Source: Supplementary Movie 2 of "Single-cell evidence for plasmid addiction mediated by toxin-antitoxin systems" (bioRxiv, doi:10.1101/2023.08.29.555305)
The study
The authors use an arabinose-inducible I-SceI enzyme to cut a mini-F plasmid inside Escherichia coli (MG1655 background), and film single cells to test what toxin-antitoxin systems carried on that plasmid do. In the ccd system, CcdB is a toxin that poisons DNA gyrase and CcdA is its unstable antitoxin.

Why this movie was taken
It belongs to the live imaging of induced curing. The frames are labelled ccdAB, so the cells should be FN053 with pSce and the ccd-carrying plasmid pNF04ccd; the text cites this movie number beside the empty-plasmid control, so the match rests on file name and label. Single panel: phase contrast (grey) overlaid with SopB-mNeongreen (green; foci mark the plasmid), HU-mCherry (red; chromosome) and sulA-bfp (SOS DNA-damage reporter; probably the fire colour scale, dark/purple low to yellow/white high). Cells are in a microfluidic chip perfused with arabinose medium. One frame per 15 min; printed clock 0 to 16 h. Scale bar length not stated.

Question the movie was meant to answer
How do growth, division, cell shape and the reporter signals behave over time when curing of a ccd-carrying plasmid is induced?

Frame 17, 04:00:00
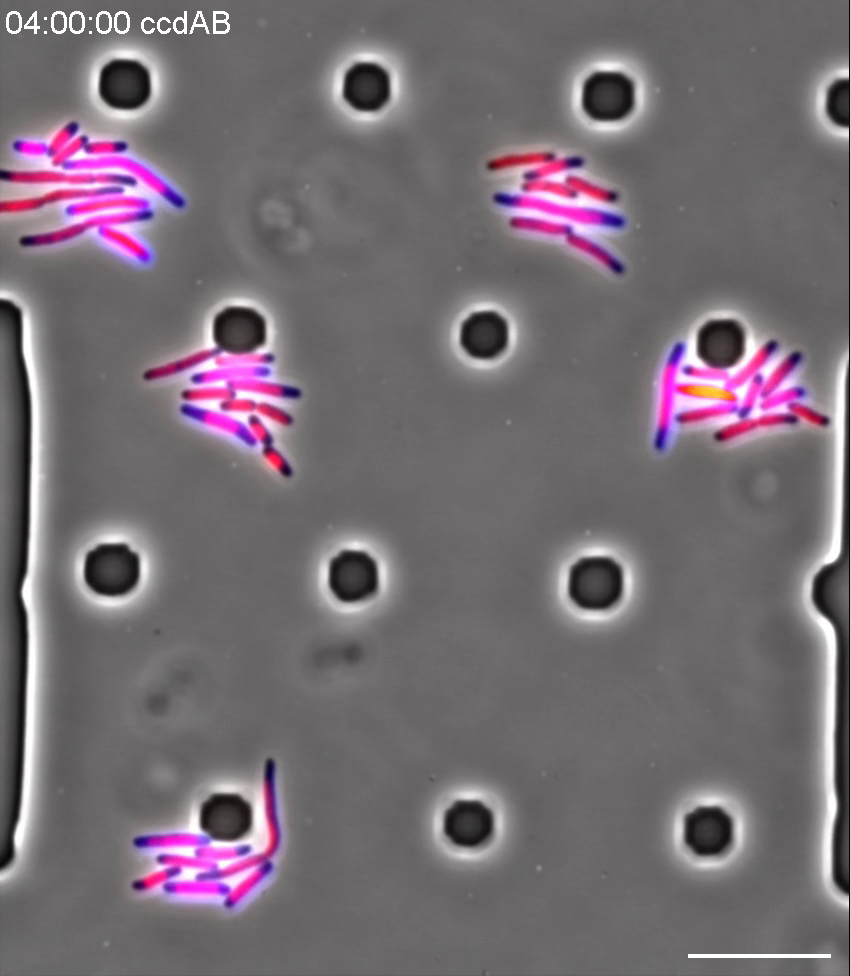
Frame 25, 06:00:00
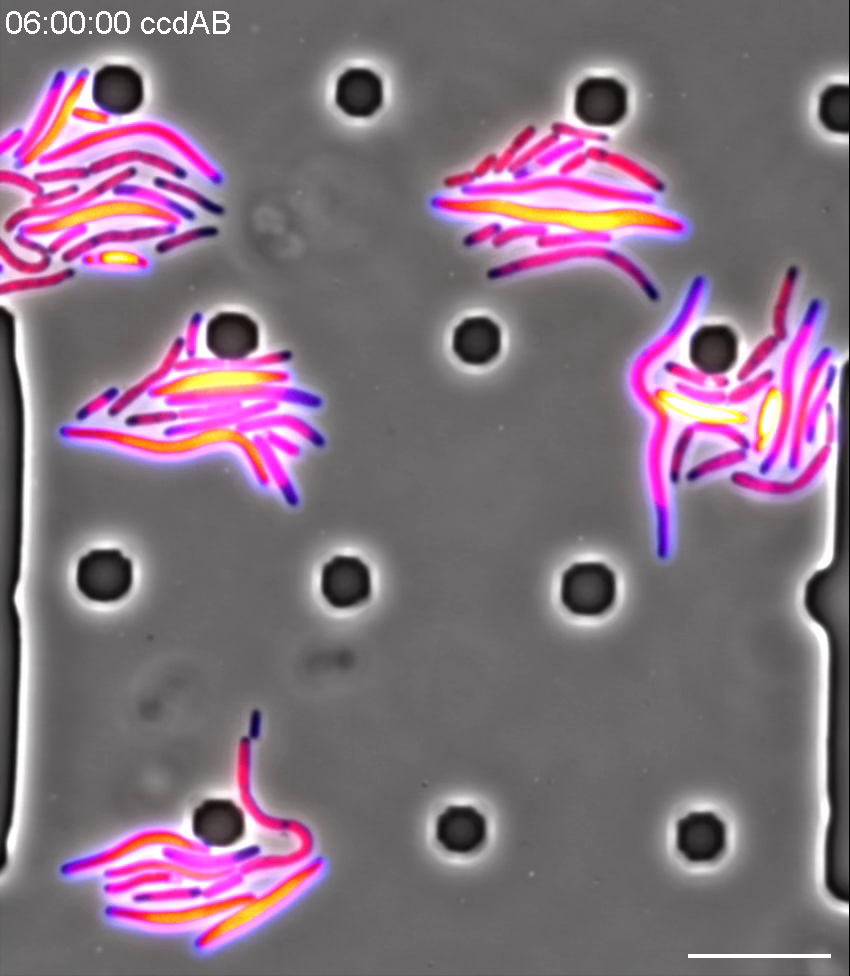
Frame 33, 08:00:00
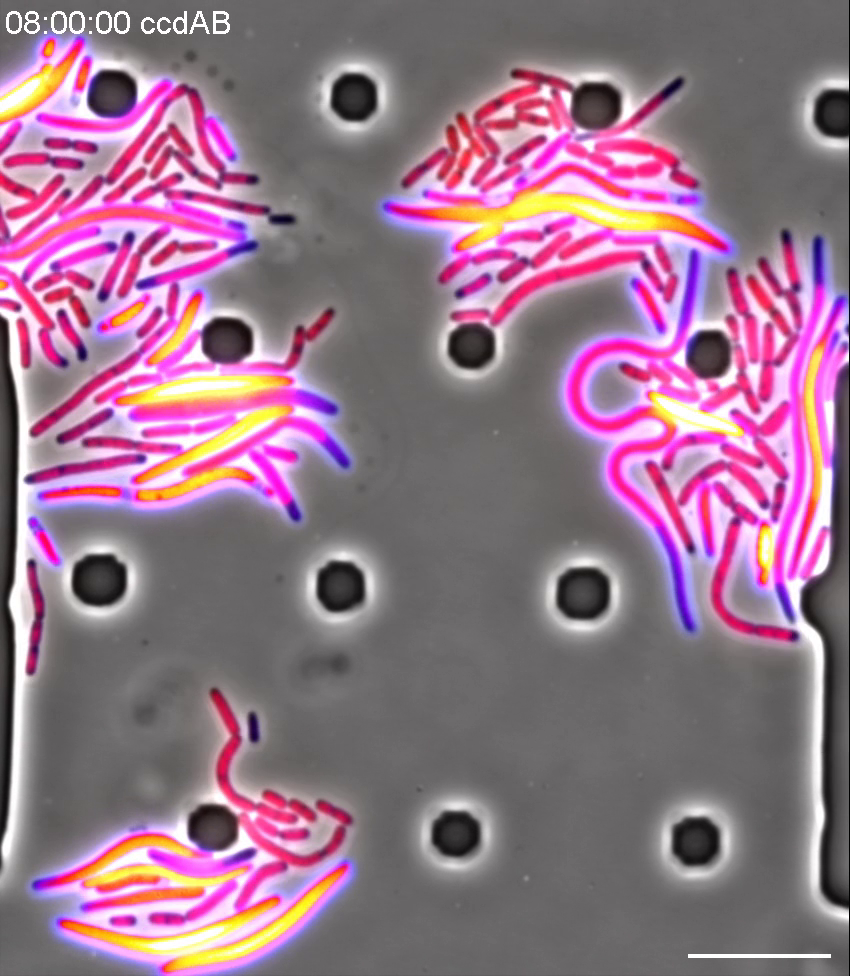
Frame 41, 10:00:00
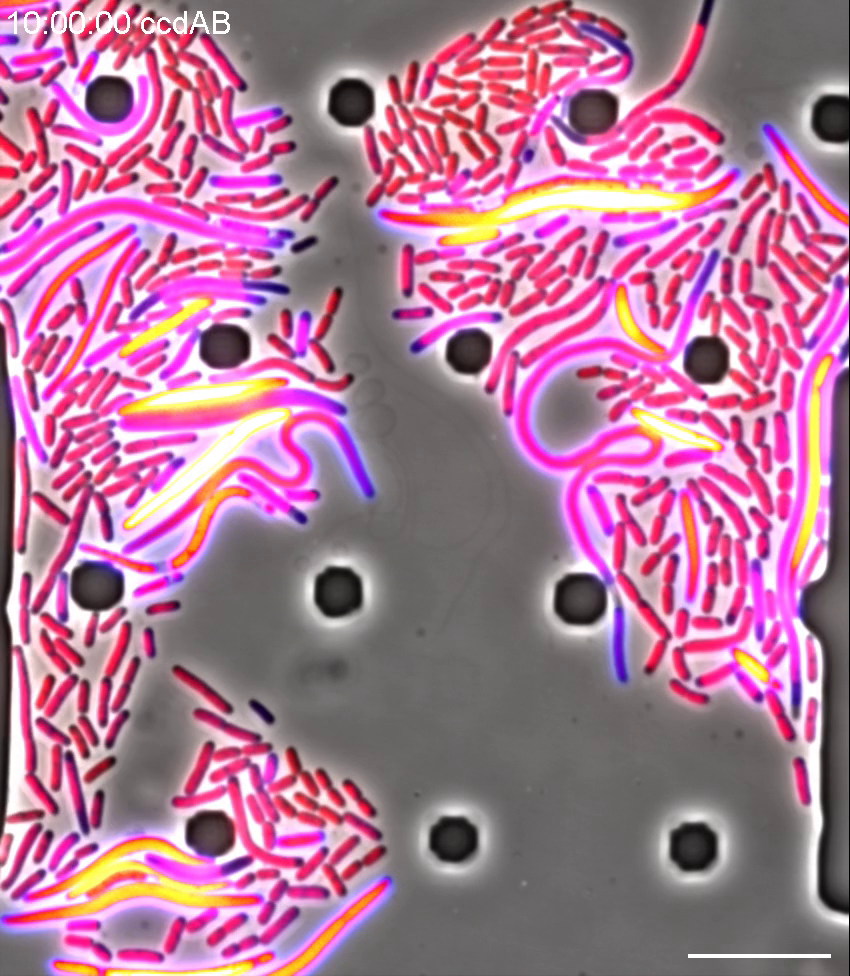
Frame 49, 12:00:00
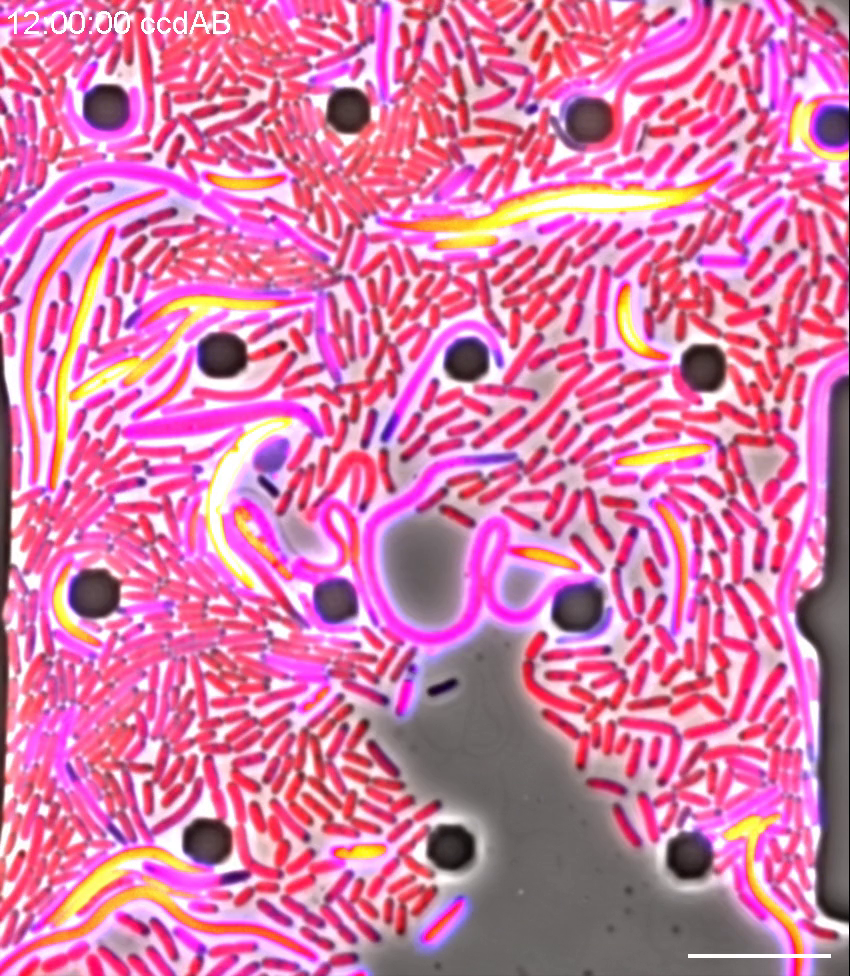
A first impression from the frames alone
The first hyperinduced cell appears to divide after many hours of arrest. Seen: this cell is the first to reach intense sulA signal, at about 03:30 to 04:00. It keeps nearly the same length from about 08:00 to 13:30, then shows a gap near its middle at 14:00 that persists to 16:00 while both halves fade. Inference: extreme SOS may be a long reversible pause and not always a terminal state, with septation returning as SulA declines. Separation of cytoplasm inside a dead or plasmolysed envelope is a real alternative, because neither half visibly grows.

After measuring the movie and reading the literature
Brightest damaged cell splits but does not recover
The first bacterium to switch on its DNA-damage alarm very strongly stops growing, slowly shrinks and, ten hours later, shows a gap across its middle; in the two filmed hours that follow neither half grows, so recovery is not shown, and whether the gap is a late division or the break-up of a dying cell cannot be settled from this film.

When E. coli loses a ccd plasmid, CcdB poisons gyrase, DNA breaks accumulate and the SOS response blocks division. The first reader proposed that the first cell to reach extreme SOS later divides, making extreme SOS a long but reversible pause.

What the claim needs is regrowth, or at least a septum in a living cell. Viability, membrane and raw HU data are not available, and red is saturated. The one test that can be run, growth of the halves, came out against it: 0 of 2 halves elongate in two hours. Both shrink by about 17-18% in length and fade.

The gap itself is real. The cell turns orange at 03:45, before any other in the field, elongates to about 105 px by 07:30-08:00 (by eye), then stops and slowly shortens. Between frames 56 and 57 (14:00) it becomes two bright pieces 11 px apart, and remains so. Of 22 bright objects at frame 54, this and one left-edge filament split by the end.

The cause is inferred. For break-up of a moribund filament: the gap appears at full size in one frame, the outer ends do not move apart (84.8 to 85.4 px), and about 13% of bright area disappears. In one uncrowded parDE filament a colourless stretch opens between coloured segments, from 5 to 22 px over frames 46-57, and is darker than the medium, so something bridges it; the filament later loses its blue signal. Against: both ccd halves keep BFP for two hours, are near-equal in size, and a faint notch precedes the gap by 30-45 min, all of which fit a septum. The parDE gap widens gradually while this one does not. I found no width constriction, but a genuine division in the same movie shows only a 2 px dip, so that test is weak. What fills the gap cannot be read. I give break-up about 55%, sterile septation about 35%, true recovery about 6%, an optical cause about 4%.

The idea is not new. The paper reports resumption in 19 of 41 loss events, with survivors at the low end of sulA signal, and Figure 4B classes most wild-type ccd segregants as nonlysed dead; this cell fits there. Division of strongly SOS-induced filaments after a gyrase poison was filmed with ofloxacin (PMC6414640). What remains is one unexplained late gap. Raw phase and HU at frames 54-60, and longer filming, would decide.

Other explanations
1. Septation without regrowth, about 35%. For: near-equal halves (294 and 292 px), retained BFP in both, early notch, and the second bright filament also split, with a smaller gap of about 3-6 px. The absence of a width dip is weak evidence: in a genuine division in this movie the width falls only from 10 to 8 px one or two frames before separation. Against: 11 px gap with no outward movement of the ends; bright length lost; halves shrink.
2. True recovery, with division as SOS declines, about 6%. For: less-bright filaments here do resume division. Against: 0 of 2 halves elongate in 2 h, both fade. Late regrowth after 16 h is untested.
3. Local out-of-plane bend, overlying neighbour or display effect, about 4%. The loss is local, lasts 9 frames and other bright cells are unaffected; an overlying cell would not remove blue signal.

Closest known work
Nearest, opened in passages: PMC6414640. E. coli after ofloxacin (also a gyrase poison): persisters filament, strongly induce SOS, septate at several places and form colonies; 25 analysed non-persisters all stopped growing and most lost fluorescence and contents; no consistent reporter difference between them. Same: strong SOS can precede division, and non-survivors stop and lose contents. Different: there the dividing cells regrow; here they do not.
Source in print, opened in passages: PMC10899753. Same system and fates; no description of a late gap in a bright cell.
PMC8123628, not opened, abstract only: sulA overexpression leads to lysis.
Left as new: only a single unexplained late gap in a bright ccd filament.

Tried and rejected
A check mask merged neighbours from frame 52 and was replaced by a tighter one. A check lost the cell in frames 21-41, so early lengths are by eye. HU in each half: unreadable. Saturated yellow cells failed as fade controls; only one unsaturated cell served, and its thresholded size was still increasing in frames 50-58, so it may be a live expressing cell and does not fully exclude bleaching in a cell that no longer makes BFP. Constriction control: real division gives only a 2 px dip, so my width test has little power; I withdrew most of its weight. Gap content test: inconclusive. An earlier estimate of the parDE gap from segment centres was replaced by a direct profile; at frame 44 the direct profile found none.

